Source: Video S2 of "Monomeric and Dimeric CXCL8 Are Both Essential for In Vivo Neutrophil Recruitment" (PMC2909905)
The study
CXCL8 (interleukin-8) can exist as monomers and dimers. The authors use a trapped monomer that cannot associate, a trapped dimer (R26C, disulfide-linked) that cannot dissociate, and the wild type. They compare neutrophil recruitment in mouse lung and cell migration in a microfluidic device.

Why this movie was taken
It belongs to the microfluidic assays, which vary the steepness and concentration of the chemokine gradient. It shows the trapped dimer; Video S1 is the monomer counterpart. The cells are human promyelocytic HL-60 cells stably expressing the receptor CXCR2, made neutrophil-like with DMSO, on a fibronectin-coated surface under constant flow. Single panel, greyscale transmitted light, no fluorescent marker. The gradient used in this movie is not stated. The gradient runs along the Y-axis; the orange arrow is not explained for the movie and may mark gradient or flow direction. The methods give one image every 20 s for 30 min, but the file has 60 frames, so its exact timing is unsure. No labelled scale.

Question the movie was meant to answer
How do the cells behave in a gradient of CXCL8 dimer, and does any movement have a preferred direction?

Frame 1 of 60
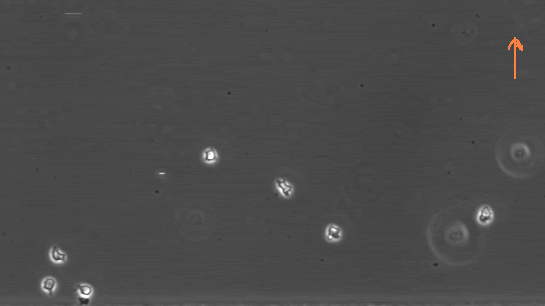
These neutrophil-like HL-60 cells sense CXCL8 through CXCR2, a Gi-coupled receptor spread over their surface. In neutrophils generally, greater receptor occupancy on one side biases Gβγ, PI3K and Rac signalling there, so branched actin pushes out a leading edge while RhoA and myosin II contract the rear; integrins gripping fibronectin turn that polarity into crawling. CXCL8 normally exchanges between monomer and dimer, and the disulfide-trapped dimer asks whether the paired form alone can activate CXCR2 and give cells a direction. Activation without directional reading would give random crawling (chemokinesis); successful gradient reading would give net drift along the gradient axis (chemotaxis).

At the start, seven cells sit sparsely on the substrate, far enough apart that most should respond individually, though three lie fairly close together near the channel edge. Most are compact and roundish with uneven, ruffled surfaces, while the cell in the middle of the field is elongated obliquely and one of the three near the edge is irregular. Those shapes suggest some cells are already spreading or polarising, but one frame cannot separate a dimer response from the spontaneous activity of DMSO-differentiated cells. No common front-to-back orientation is evident, so directional bias remains to be tested, against possible push from the flow as well.

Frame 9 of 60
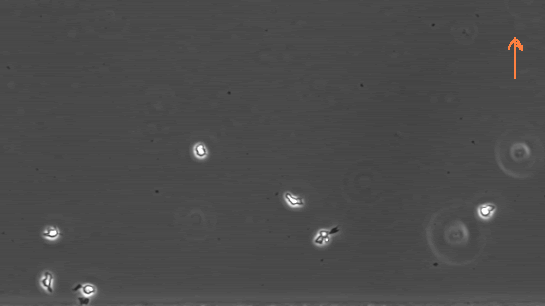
The cells are now crawling actively, but they do not yet share a direction. The middle cell shows the front-rear division of labour most clearly: its body advances against the arrow while a thin tail stays anchored to the fibronectin, then the tail releases and shortens into the body. That stretch and recoil fits integrin adhesions holding the rear until, probably, RhoA-myosin II contraction detaches it. Its nearest neighbour, round at first, has since polarised, and its body moves away from a dark process whose tip stays nearly fixed, so this is more likely an anchored tail than a leading pseudopod.

The uppermost of the three cells near the channel edge travels more than a cell diameter along the arrow, and the uppermost cell of the whole field shifts about half a diameter obliquely, partly the same way. The other two near the edge and the isolated cell shift little and mainly change shape. Such divergent paths argue against passive push by the flow. They fit CXCR2-driven motility, but seven cells over eight frames cannot separate chemokinesis from weak chemotaxis or spontaneous crawling.

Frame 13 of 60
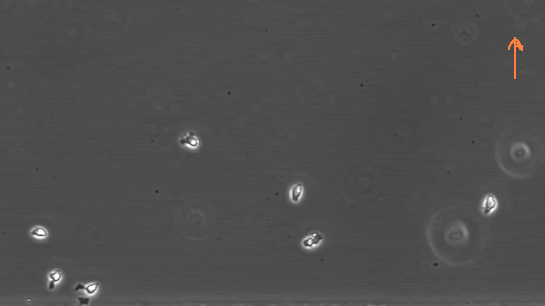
The cells are choosing new fronts, and a slight tilt along the arrow becomes easier to see. The middle cell, previously advancing against the arrow, puts out several competing lobes, then settles into a narrow shape along the arrow's axis and shifts that way; probably one Rac-driven protrusion won and the others collapsed. The uppermost cell, the one farthest to the side and one near the channel edge also move along the arrow, the last trailing a dark tail.

Others differ: the middle cell's neighbour keeps moving away from its dark process, mostly sideways but also slightly against the arrow, and the process then detaches and shortens abruptly, supporting the anchored-tail reading. Another cell travels sideways, and the one nearest the edge stays tethered. Passing particles leave streaks across the arrow, so the arrow more likely marks the gradient than the flow. Four of seven over short distances hint at chemotaxis to the dimer, but are also compatible with random motility.

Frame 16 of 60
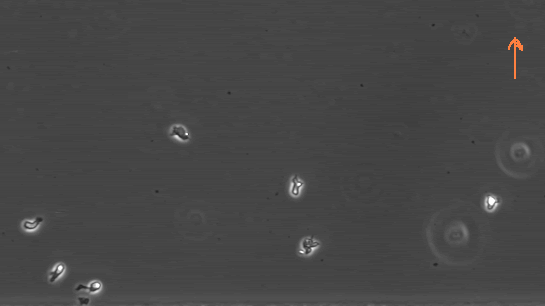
The cells repeatedly rebuild their fronts and rears, and the slight bias along the arrow persists. One of the group near the channel edge rounds up, then grows a dark-tipped process whose tip advances along the arrow while the body first slips sideways, then follows. A tip that moves forward is more likely an actin-rich pseudopod than an anchored tail. Its neighbour replaces a forked rear with one straight tail and also advances obliquely along the arrow, whereas the cell nearest the edge pulls away from its fixed tail, stretching it.

The uppermost cell becomes darker and seemingly flatter, suggesting stronger spreading on fibronectin, and crawls obliquely along the arrow. The middle cell keeps that axis even as its front forks, so polarity outlasts individual protrusions. Its neighbour, however, sprouts several lobes and slips slightly backwards, and the most isolated cell retracts its tail and rounds almost in place. The persistence mildly strengthens the case for dimer-guided chemotaxis, but the gradient's orientation is unconfirmed and the paths are short.

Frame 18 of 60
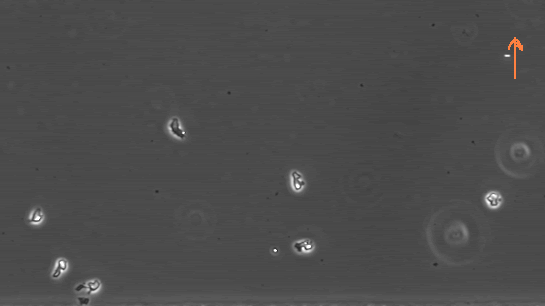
The same four cells keep advancing along the arrow, so polarity now looks more persistent, at least in these individuals. In the outermost cell of the group near the channel edge, the dark process pushes on along the arrow, then the body catches up and the cell becomes compact, which supports the pseudopod reading: protrusion first, rear retraction second. The cell beside it draws its tail forward behind the advancing body, probably by myosin-driven contraction and adhesion release. The uppermost cell swings from an oblique shape to one closer to the arrow's axis, extending a new front while a bright knob stays at its rear. The middle cell also advances.

The remaining three show that shape, motility and direction can separate. The middle cell's neighbour remodels its lobes and slides across the arrow, while the cell nearest the edge remains tethered by its tail. The isolated cell stays round and lobed, with no obvious front, yet edges along the arrow by nearly as much as the slower of the four. This is still compatible with partial chemotaxis or with persistent random walks.

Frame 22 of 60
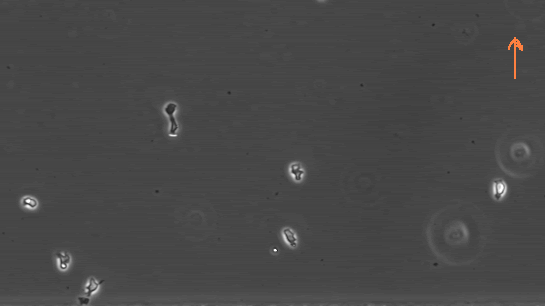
The directional bias now becomes nearly general: six of the seven bodies shift along the arrow. The isolated cell, lobed and only edging forward before, elongates and advances faster that way. The middle cell's neighbour is the one that newly joins: having moved sideways or slightly backward until now, it swings from lying across the arrow to an oblique alignment and starts to gain ground along it, though it still travels farther sideways. Turning of an already polarised cell fits CXCR2 signalling re-biasing the front, though a chance turn remains possible. The cells' sideways shifts differ, so flow drag explains the common component poorly.

The uppermost cell shows front and rear uncoupling. Its front pushes on while the rear hardly moves, stretching the cell into a dumbbell with a thin waist, probably because fibronectin adhesions outlast the forward pull. The cell nearest the edge withdraws its sideways tail and points a thin spike obliquely forward, yet its body gains almost nothing, so it must still be held at another point. Chemotaxis to the dimer is better supported, but the gradient's direction is still unconfirmed.

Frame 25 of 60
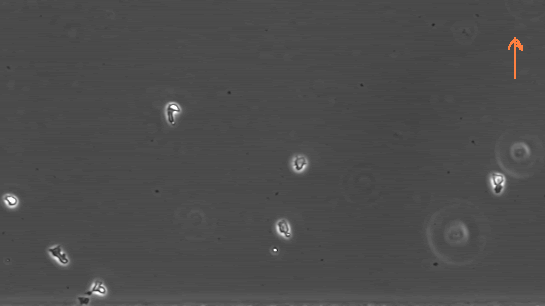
The uppermost cell resolves its stretched shape by releasing its rear, completing a front-first, rear-later crawling cycle. The rear jumps forward within one frame while the front barely moves, so the dumbbell shortens; such fast recoil fits sudden failure of integrin adhesions under cortical tension, probably myosin-driven. The front then broadens into lobes without advancing, so the gain here comes from the rear.

Beside the channel edge, the cell with a forked front lets one arm grow while the other shrinks, turning it obliquely along the arrow: probably competition between Rac-driven fronts. The middle cell, its neighbour and the isolated cell also gain ground along the arrow.

The outermost cell, however, rounds up and travels mostly across the arrow. Rounding suggests weaker spreading, so flow could help push it, though others drift the opposite way. The cell nearest the edge loses its spike but stays tethered. The bias persists, but individual cells still leave it.

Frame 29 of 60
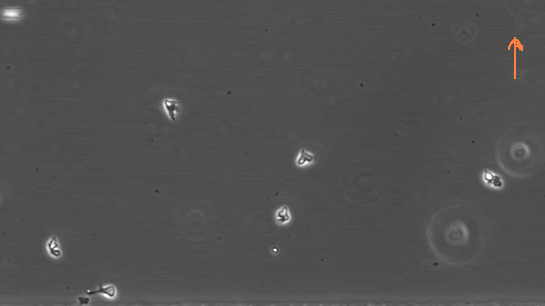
The bias along the arrow survives as steering in individual cells rather than as a uniform drift. Beside the channel edge, the cell with competing front arms pulls its rear in, rounds its front into a hook, then extends a pointed process up the arrow, swinging from oblique to nearly aligned. This looks like a new, probably Rac-driven front replacing the old one. The lower of the two central cells advances furthest, about half a cell length or more; the upper one stretches obliquely, then forks and gains less. The uppermost cell repolarises with a small gain, and the isolated cell loses its aligned shape and turns aside.

The outermost cell, still round, slips sideways and against the arrow, mostly in one step, then passes out of view. It is probably not washed away: a faint halo, probably its own, lingers at that border and is already creeping back along the arrow. Drag may have helped the one slip. The cell nearest the edge crawls across the arrow, drawing its fixed tail into a thin strand, so adhesion still outlasts traction there. Chemotaxis to the dimer remains plausible, but not universal.

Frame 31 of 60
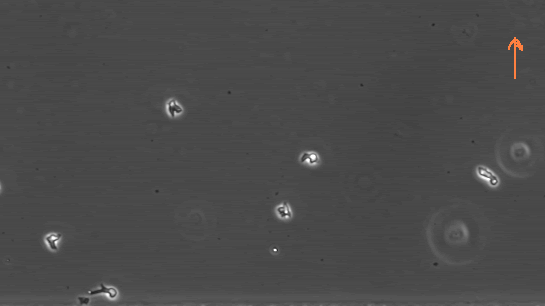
The cells are remaking their fronts, with three still gaining ground along the arrow. The lower central cell and the one beside the channel edge go through a similar cycle: the body briefly becomes rounder and brighter, so probably thicker, with a small dark rear, then flattens into new lobes slightly farther forward. The edge-side cell's front splits into two arms above a short tail. This fits contraction followed by renewed, probably Rac-driven spreading. The isolated cell regains the polarity it had lost, condensing and then stretching obliquely up the arrow with a round knob behind.

The cell that left the field seems to crawl on just outside it, because the halo at the border keeps moving along the arrow.

The upper central cell instead becomes two-lobed across the arrow and slips sideways. The uppermost draws in its pointed rear while growing a side lobe, with almost no net gain. The tethered cell's body rounds, but its tail stays fixed. Direction thus survives repeated loss of front shape in some cells, which suits a persistent external cue, although these gains are well under a cell length.

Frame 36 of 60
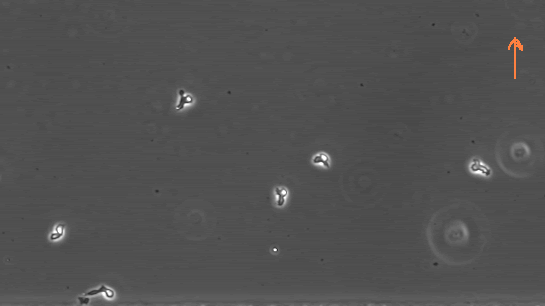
Four of the six cells in view gain ground along the arrow, and the uppermost, nearly stalled before, rejoins them. It pushes out a dark protrusion obliquely forward, spreads into a dark, probably thin body, then splits its front into one arm along the arrow and a lobe to the side above a trailing tail. The new front thus precedes the advance, as expected if Rac-driven actin sets direction.

The lower central cell again goes furthest, rounding briefly and then re-extending along the same axis. The cell beside the channel edge loses one of its two arms, leads with a rounded body and draws its tail in. The isolated cell shortens and re-forms a lobed front, still moving obliquely forward.

The upper central cell slides sideways with no forward gain, and the tethered cell changes shape without advancing. Sideways shifts still differ between cells, so a common push from flow remains unlikely. Repeated return to one axis strengthens the case for dimer chemotaxis, with imperfect steering.

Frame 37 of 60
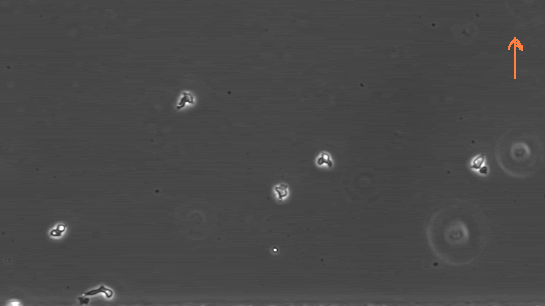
The cells spend this single interval mostly resetting shape, with rears catching up more than fronts advancing. The lower central cell pulls its rear forward by roughly a third of its length while its front gains less, turning a stretched two-lobed body into a compact, spread one; this fits myosin-driven retraction after adhesion release. The isolated cell changes most: its oblique body becomes a wedge pointing along the arrow, and its tail condenses into a dark knob drawn in behind. Its polarity has thus swung back toward the common axis.

The uppermost cell loses its separate forward arm, which is probably absorbed into a broader front, while its tail stays put. The cell beside the channel edge condenses into two rounded lobes, and the upper central cell shifts slightly sideways. The tethered cell barely changes. A bright round body appears at the channel edge, perhaps a weakly attached cell. One step adds little new evidence for chemotaxis.

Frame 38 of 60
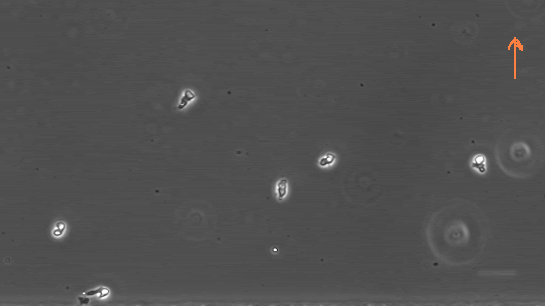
The lower central cell moves into the protrusion half of its cycle: having just pulled its rear in, it now narrows and extends its front along the arrow while the rear stays in place. This alternation fits renewed, probably Rac-driven actin growth from a fixed adhesive base, again on the same axis.

The uppermost cell loses its side lobe and concentrates into one rounded front ahead of its still-anchored tail, with a slight oblique gain. Beside the channel edge, the two-lobed cell turns closer to the arrow's axis, though its body hardly travels. The isolated cell rounds and brightens, probably thickening as it contracts, and draws its dark knob closer. The upper central cell merges three lobes into two along an oblique axis, shifting mostly sideways.

The tethered cell condenses its front without freeing its tail. The bright body at the edge has gone, consistent with a weakly attached or passing cell. Several cells realign, but one interval adds little evidence of net chemotaxis.

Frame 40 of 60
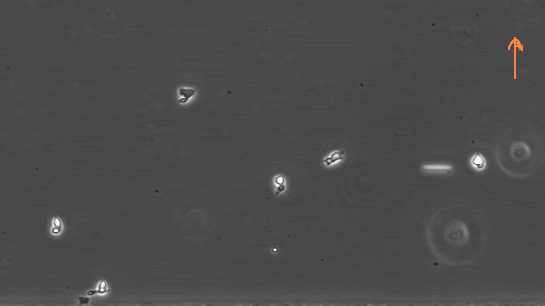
The tethered cell, long held across the arrow, now builds its body along it: within the last step, its bright mass elongates up the arrow while its tail stays fixed near the channel edge. This looks like repolarisation, probably a new Rac-driven front. Particles still streak across the arrow, so flow drag explains the turn poorly, but a chance turn or guidance by the channel edge remains possible.

The uppermost cell first splits its front into two lobes, then merges them into a dark, fan-shaped, probably thin sheet. Its tail shortens while its leading margin hardly advances, so protrusion spreads the front as the rear catches up. Beside the channel edge, the cell broadens its front, then narrows along the arrow with a small gain. The lower central cell also gains, now led by a bright rounded body above a dark tail.

The isolated cell absorbs its rear knob and rounds up nearly in place, while the upper central cell rounds and then stretches obliquely, shifting mainly sideways. Alignment is thus spreading further than actual travel.

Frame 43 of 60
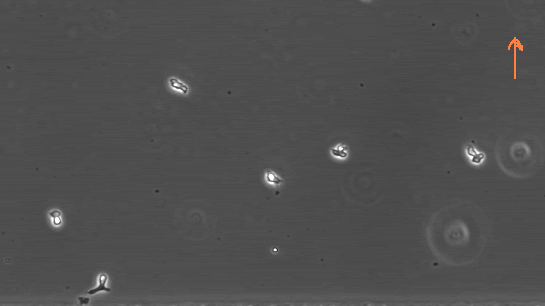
All six cells now gain ground along the arrow, including the upper central cell, which had mostly slid sideways. It contracts into a bright, probably thick ball, then re-spreads as lobes farther forward. The gains are still short, but this is the broadest agreement so far, modestly favouring chemotaxis to the dimer over independent random walks.

The uppermost cell shows steering through a new front: its fan collapses, a dark process reaches obliquely forward, and the body stretches in behind it, probably Rac-driven protrusion followed by contraction. The isolated cell flattens from its rounded state and extends a narrow front obliquely along the arrow. The lower central cell pulls free of its rear and uncovers a dark speck that lay on the substrate before it arrived. The speck is now about twice as large in area, so the cell may have left a scrap of its tail there, or gathered debris onto it. The tethered cell's front creeps forward above its fixed tail and a new side foot, making a tripod.

Sideways shifts remain opposed between the two central cells, so shared flow drag explains their advance poorly.

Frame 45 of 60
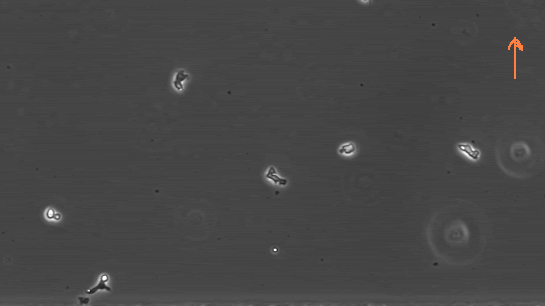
The cells keep edging forward, but this interval mostly shows how they reorient. The uppermost cell turns most clearly: lying obliquely, it first spreads into a wedge with a new lobe facing up the arrow, then lengthens along that axis with a dark, probably thin front. Growing a fresh front from its flank fits locally biased Rac-driven actin, although one turn could be chance.

The lower central cell sprouts several points, then keeps one arm up the arrow and another off to the side, so competing fronts stall it. The isolated cell narrows its rear into a beaded tail, then draws it in as its tapered front advances obliquely. It and the upper central cell converge, each moving more sideways than forward, again arguing against shared drag. The cell beside the channel edge also gains slightly but becomes two-lobed across the arrow. The tethered cell's head shrinks to a bright, rounded bulb above its fixed feet, without advancing.

The cells' shapes therefore agree less than before, yet all five untethered bodies still creep along the arrow. Guidance by the dimer, if present, is noisy at the level of fronts but shows in the net displacement.

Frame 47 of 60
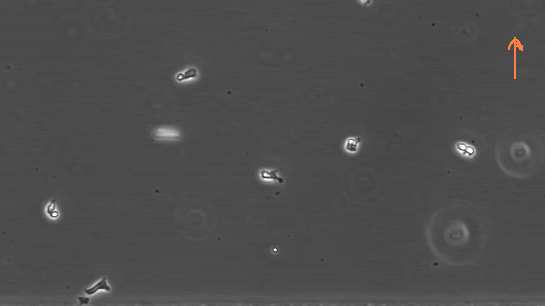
The cells again show that where the front points and where the body goes can differ: some turn away from the arrow while others turn toward it, yet all five untethered bodies still gain a little ground along it. The uppermost cell, just aligned along it, grows a dark arm from its flank, then draws its rear up into a bright knob behind that arm and ends lying mostly across the arrow. This fits a new, probably Rac-driven front taking over. Its body shifts obliquely, about as far forward as sideways, so the turn slows its progress little but weakens the idea of a stable, well-steered front. The lower central cell loses its arm up the arrow and shifts mainly sideways ahead of a dark tail.

Conversely, the two-lobed cell beside the channel edge extends a narrow front up the arrow from a round rear. The upper central cell contracts to a bright ball, then re-spreads slightly farther forward. The isolated cell rounds into two lobes with little gain, and the tethered cell flattens its bulb without advancing.

A blurred body, probably a cell in suspension, streaks across the arrow with the flow, while the uppermost and lower central cells shift in opposite sideways directions, so drag alone cannot explain their turns.

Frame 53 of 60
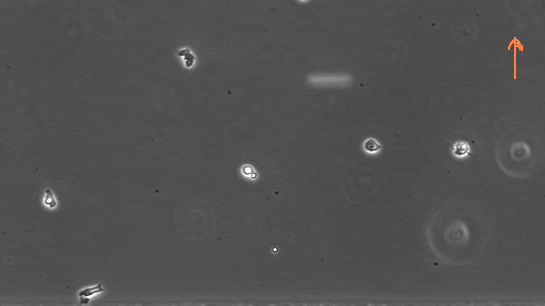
The cells now split into steered and unsteered behaviour, with clear travel along the arrow in only two of six. The uppermost cell, just turned across it, broadens into a wedge and realigns within two frames, then gains about a cell length behind a dark, probably thin front and ends with that front split. Its earlier detour was therefore transient; return to the same axis fits CXCR2 bias re-selecting a Rac-driven front. The cell beside the channel edge keeps its aligned axis through a brief rounding, then re-extends a tapered front farther along.

The two central cells move apart across the arrow, so flow cannot carry both. The lower draws its tail into a small knob and rounds behind a shifting front; the upper contracts to a bright ball, then re-spreads. The isolated cell rounds up with short spikes, barely travelling. The tethered cell's mass slides back toward its fixed foot while a dark arm stays extended, so adhesion there still defeats advance. Dimer guidance looks intermittent at best.

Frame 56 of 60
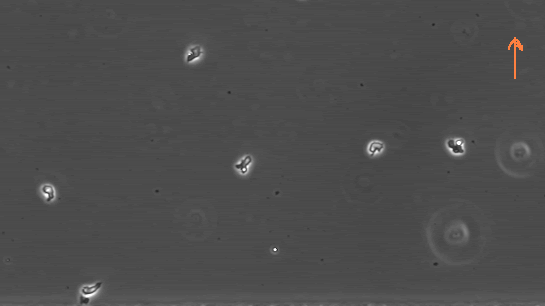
The cells reorient by swinging their rears behind new fronts, and the lower central cell shows this best. It starts as a bright, probably thick ball with a trailing knob, flattens, contracts crosswise, then re-spreads with one arm obliquely up the arrow, a competing side arm, and the knob now almost directly behind. The knob behaves like a uropod, the myosin-rich rear of neutrophil-like cells, so the whole polarity axis probably turned; the body gains somewhat under half a cell length.

The cell beside the channel edge stretches along the arrow into a dumbbell, then shortens as its rear draws in, and makes the largest gain of this interval, about half a cell length. The uppermost cell swings its front to the other side of the arrow and retracts a thin tail, moving more sideways than forward.

The upper central and isolated cells drift toward each other with little gain, again not a shared push by flow. The tethered cell retracts and re-extends its arm over its fixed foot. Half the cells therefore still progress along the arrow, compatible with weak, noisy dimer guidance but not proving it.

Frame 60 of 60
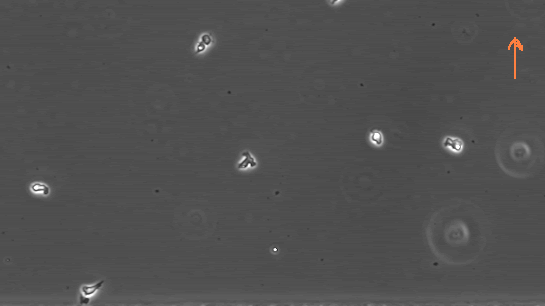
The cells end as they have behaved for much of the movie, rebuilding fronts constantly but progressing along the arrow only in part. The upper central cell now steers: it gathers scattered lobes into a narrow body along the arrow, then draws its rear in and becomes compact and bright, over half a cell length farther on. This fits protrusion followed by myosin-driven contraction. The uppermost cell gains similarly on an oblique path, ending with a dark front lobe and bright rear. The lower central cell flattens into an arch across the arrow, then raises a new, probably Rac-driven front from its middle.

The cell beside the channel edge instead turns across the arrow, trailing a dark rear. The isolated cell barely travels, and the tethered cell stays fixed.

Taken together, the cells are clearly motile with the dimer present, and repeated returns to one axis favour noisy chemotaxis. Unconfirmed gradient direction and few cells prevent certainty; no-gradient and monomer comparisons would test it.

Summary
CXCL8 dimer can act on these HL-60 cells through CXCR2, whose Gi signalling probably places Rac-driven actin fronts while myosin contracts rears gripping fibronectin. Times assume 20 s per frame and are nominal. At frame 1, seven mostly compact cells share no orientation. By frame 9 (2:40) they crawl in differing directions. By frame 22 (7:00) six of seven shift along the arrow, and the uppermost cell shows front and rear uncoupling, stretched into a dumbbell. Around frame 28 (9:00) one rounded cell leaves the view, but a halo, probably its own, keeps moving along the arrow at the border for several frames. From frames 36 to 45 (11:40–14:40) the rest repeatedly round up, split fronts and re-form them, often again along the arrow. By frame 60 (19:40) all five untethered cells still in view lie about three to six cell diameters farther along the arrow than at the start. The tethered cell has no net displacement. Whole-movie displacement is thus more consistent than the short steps suggested.

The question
The movie answers this partly. The cells are motile and keep remodelling with the dimer present, and their movement has a preferred direction: every untethered cell that stays in view ends farther along the arrow. The uppermost cell, the one starting beside the channel edge and the isolated cell advance most directly, with net gain along the arrow equal to about two thirds of the path length. The two central cells manage only a third or so and travel more sideways than forward, in opposite directions. That divergence, with particles streaking across the arrow, argues against simple flow drag. Chemotaxis with imperfect steering fits best, and in other work trapped CXCL8 dimer does trigger calcium release in human neutrophils [PMC5717344]. However, which end of the gradient the arrow points to is unconfirmed, only five cells contribute fully, and there is no gradient-free control. In the companion monomer movie, 14 of 24 track segments also shift clearly along its arrow and one against, so the bias is not special to the dimer. Differing or unstated conditions prevent a comparison of strength.

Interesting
First, the central cells drift apart while both advance, but not steadily: the lower moves aside mainly before frame 25 and again from about frames 40 to 56, the upper on the other side mainly from frames 25 to 56. Polarity memory could compete with gradient sensing; in HL-60 cells the rear of a strongly polarised cell is refractory to new receptor input [PMC8595366]. The divergence is clear; its cause is uncertain. Tracking many cells while rotating or removing the gradient would test it.

Second, the tethered cell rebuilds its front throughout but stays beside a dark patch at the channel edge (frames 1, 36, 60). It withdraws its first, sideways tail by frame 21 without getting free, so a second hold, perhaps on the patch or the edge, may limit its travel more than protrusion does. I am confident of the tethering, not the mechanism. Integrin-blocking antibody, varied fibronectin density and adhesion imaging would help.

Third, several cells round up, then re-spread along their former axis, so a persistent cue or internal memory may outlast the visible front. Confidence is moderate. Rac and myosin reporters, with the gradient removed during rounding, would separate these.

